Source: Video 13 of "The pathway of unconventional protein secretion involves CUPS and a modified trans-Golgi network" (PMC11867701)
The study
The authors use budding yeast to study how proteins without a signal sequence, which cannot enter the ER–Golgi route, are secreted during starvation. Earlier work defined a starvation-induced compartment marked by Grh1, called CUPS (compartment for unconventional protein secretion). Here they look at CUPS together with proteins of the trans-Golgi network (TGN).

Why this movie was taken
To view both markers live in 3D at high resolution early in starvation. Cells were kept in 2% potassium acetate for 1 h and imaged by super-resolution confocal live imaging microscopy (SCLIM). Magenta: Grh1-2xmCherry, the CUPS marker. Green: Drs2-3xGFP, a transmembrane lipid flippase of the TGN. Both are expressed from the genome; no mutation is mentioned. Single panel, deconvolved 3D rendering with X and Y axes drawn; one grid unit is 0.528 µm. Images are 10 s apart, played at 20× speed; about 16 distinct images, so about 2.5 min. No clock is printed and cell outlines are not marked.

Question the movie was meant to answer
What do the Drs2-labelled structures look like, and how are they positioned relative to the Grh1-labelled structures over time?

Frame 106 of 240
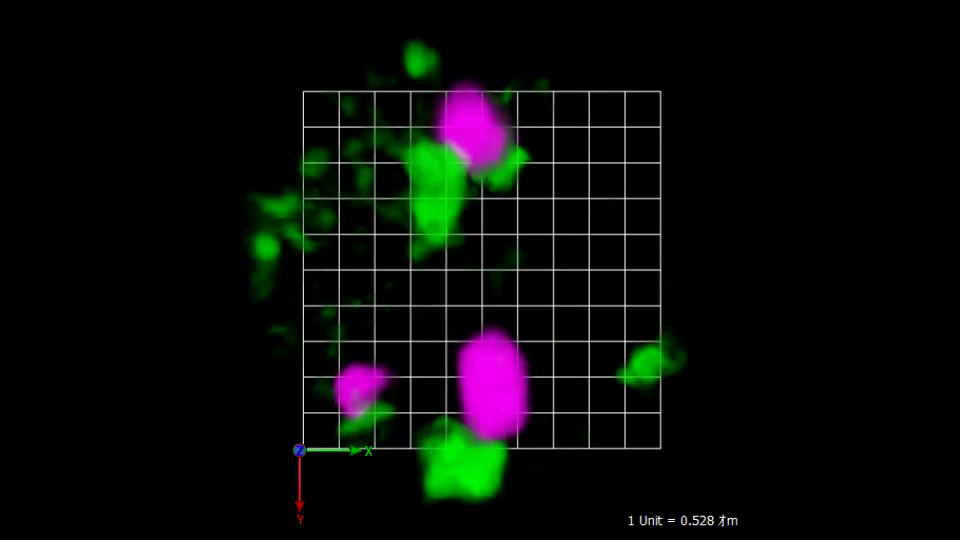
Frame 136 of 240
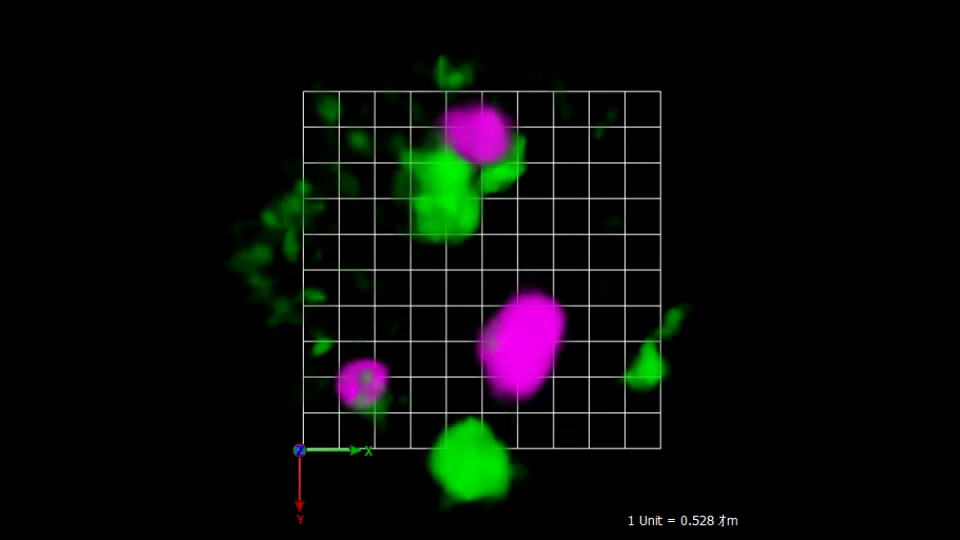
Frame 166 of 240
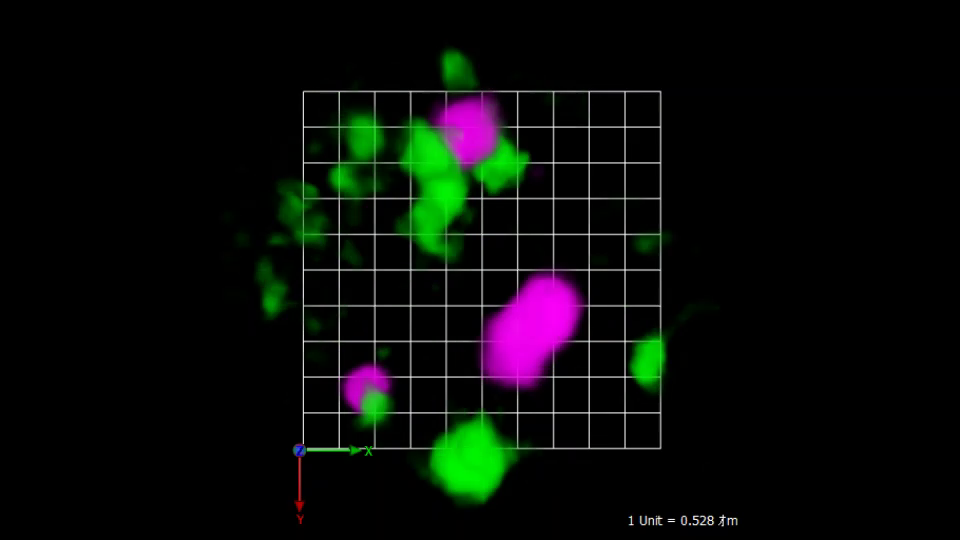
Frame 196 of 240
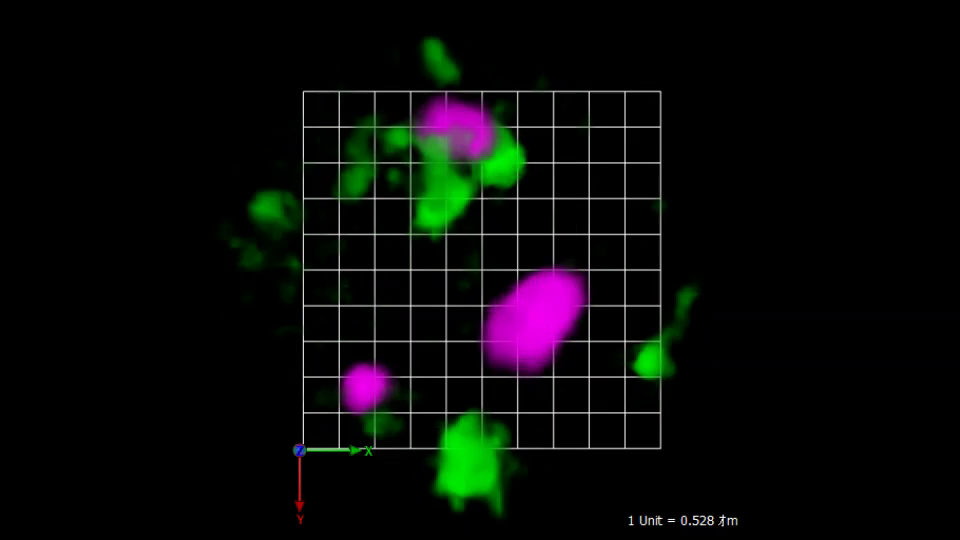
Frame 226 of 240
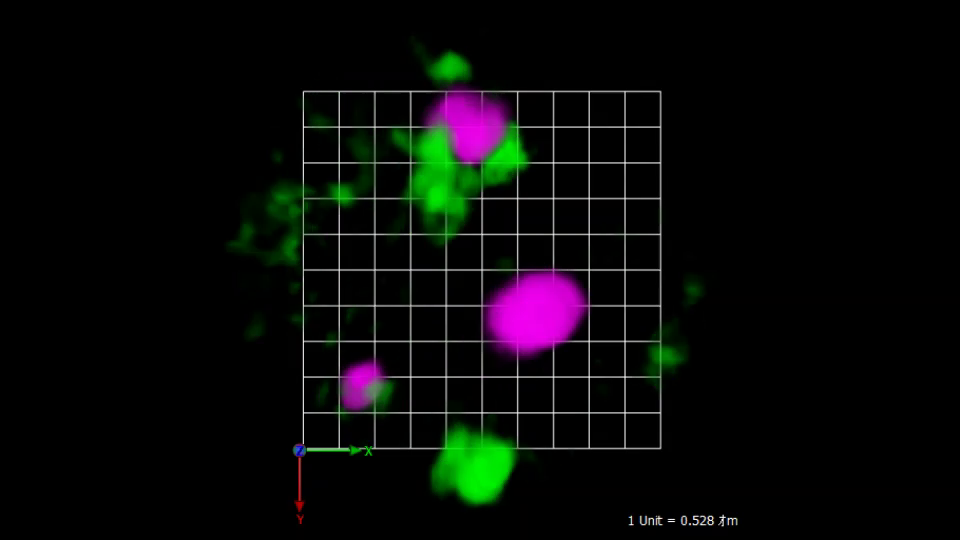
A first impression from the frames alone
The largest CUPS body leaves its TGN partner with release-like kinetics: steady, then quick, then slowing. Seen: from about 10 to 70 s the Grh1 body's centre stays within a few tenths of a micrometre of one place, against a Drs2 structure that is also steady. Between about 70 and 90 s (frames 106 to 136) it moves by roughly 0.7-0.8 µm. It then creeps on by perhaps another 0.4-0.5 µm, slowing toward the end, and does not come back. The Drs2 partner barely moves. Inference: steady, then fast, then decelerating movement is what loss of a restraint would give (a tether failing, or escape from a crowded pocket), and it fits free diffusion or constant transport less well. It suggests that CUPS-TGN association early in starvation is a bound state with a finite lifetime, and that the TGN member is the better anchored one. It is a single event sampled every 10 s.

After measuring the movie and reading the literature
Large CUPS body parts from Golgi-derived neighbour once
In one starving yeast cell, one large body marked by the secretion protein Grh1 lies against a Golgi-derived structure for about 80 seconds, turns by roughly 70 degrees, then moves about half a micrometre away and stays away; nothing here shows that a tether was broken.

This is one separation, of one of three Grh1 bodies, in one cell. The tests that a failing tether would need (many pairs, faster volumes, a contact reporter, tether or cytoskeleton perturbation) cannot be run here. The one available, whether the body takes smaller steps while supposedly held, came out against it.

What is seen. Videos 14 and 15 show the same cell from other angles. Fitting cameras to the grids placed the bodies in 3D with about 1-2 px error. The centres stay 0.91-1.10 µm apart until 70 s, then 1.06 at 80 s, 1.32 at 90 s and about 1.56 at 150 s. At a low threshold the outlines touch in three views through 80 s; all three show a gap from 90 s. At a higher threshold a gap has opened in the front view by 80 s, and from below small gaps come and go earlier. Perspective inflates the front view about 1.8-fold, so the fast move is about 0.45 µm and the creep about 0.23 µm. The first-interval jump is a shared depth offset.

The distance fits a flat phase, onset near 77 s and relaxation over about 21 s, though the slowing rests mainly on one interval. Step size is no smaller before (0.153 µm) than after (0.115), with 0.272 at 80-90 s. The body is confined in place, not quieter. Random walks with jitter rarely reproduce plateau and step (P 0.002 or less), hop-tailed walks do so up to 4.5%, and the largest step alone is unremarkable. The event was also picked by eye.

Between 40 and 80 s the body turns nearly 70 degrees and its near end shifts about 0.5 µm. That fits a weak contact or caging better than a fixed attachment. The authors label this body 'Free' in Fig. S4A. The partner moves little, but so does the small CUPS body, so special TGN anchoring is unsupported. Attraction, cause of release and anchoring remain untested.

No independent repeat exists: 0 of 1 comparable pair (Video 12, zoom-limited). Video 11 / Fig. 7A is this same cell from below (r = 0.996), and its legend conflicts with the panel label and Video 13.

The paper reports Drs2-CUPS colocalisation in 26% early and 10% late, as transient. CUPS-Snf7 contacts of 10 s to 10 min and Grh1 'hug-and-kiss' are known. What remains new is one measured time course, with rotation before departure: a new case of a known kind.

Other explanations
(1) Chance neighbours: a large body confined by its surroundings, then hopping, without attraction: about 38%. For: 'Free' label; equal step sizes before and after; rotation; hop-tailed walks with little jitter reach P 0.045 (3D) and 0.039 (XY). Against: the same walks with 0.06-0.08 µm jitter give P 0.004 or less; a cage with a single release would look identical to a tether and cannot be separated here.
(2) Active pulling (motor, ER or actin): about 5%. For: departure without return. Against: mean step falls to about 0.1 µm per 10 s after 90 s; no cytoskeleton marker, so untested.
(3) Rendering, drift or focus: about 2% for the 80-90 s event, because the partner and the other two bodies do not share it and four views agree. It does explain the 0-10 s jump and the inflated distances.
(4) TGN specifically anchored: not supported. The partner moves little, but so does the small CUPS body (lag-1 MSD 0.008 and 0.009 µm²; top CUPS 0.015; large body 0.026).

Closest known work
Nearest: PMC11867701 (opened), the source: transient Drs2-Grh1 colocalisation and contacts. Same: cell, markers, transience. Differs: no separation kinetics, and this body called Free.
PMC4868542 (opened): CUPS and Snf7 compartments contact and part; 22 of 37 events last 10-30 s, 15 longer, up to 10 min. Same kind of finite association, different partner, no displacement kinetics.
PMC10950332 (opened): Grh1 puncta approach ER exit sites, associate 2-3 s and dissociate, by SCLIM. Different partner and time scale.
PMC4811765 and PMC4850707: search results only; starvation restricts motion in yeast.
Left as new: one 3D time course of a CUPS-TGN separation, with rotation beforehand.

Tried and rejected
Video 11 as an independent repeat: rejected, same cell. Distances from the front-view grid: rejected, inflated about 1.8x. 0-10 s jump as motion: rejected, shared z offset. Smaller steps while held: tested and not found. Fixed hinge: not supported, near end shifts 0.50-0.56 µm at five thresholds (ellipse end, projected in XY). Largest step as evidence of release: rejected (P about 0.45 relative, 0.20 absolute). Plateau alone in relative 3D: weak (random walk P 0.07 and 0.048 with noise; permutation P 0.011). Joint camera fit using hand-read v14 walls: poor for v14 (5.8 px), replaced by floor corners. Video 12 distances: confounded by zoom. Video 16 steps: measured in px, unused because there is no comparable pair.

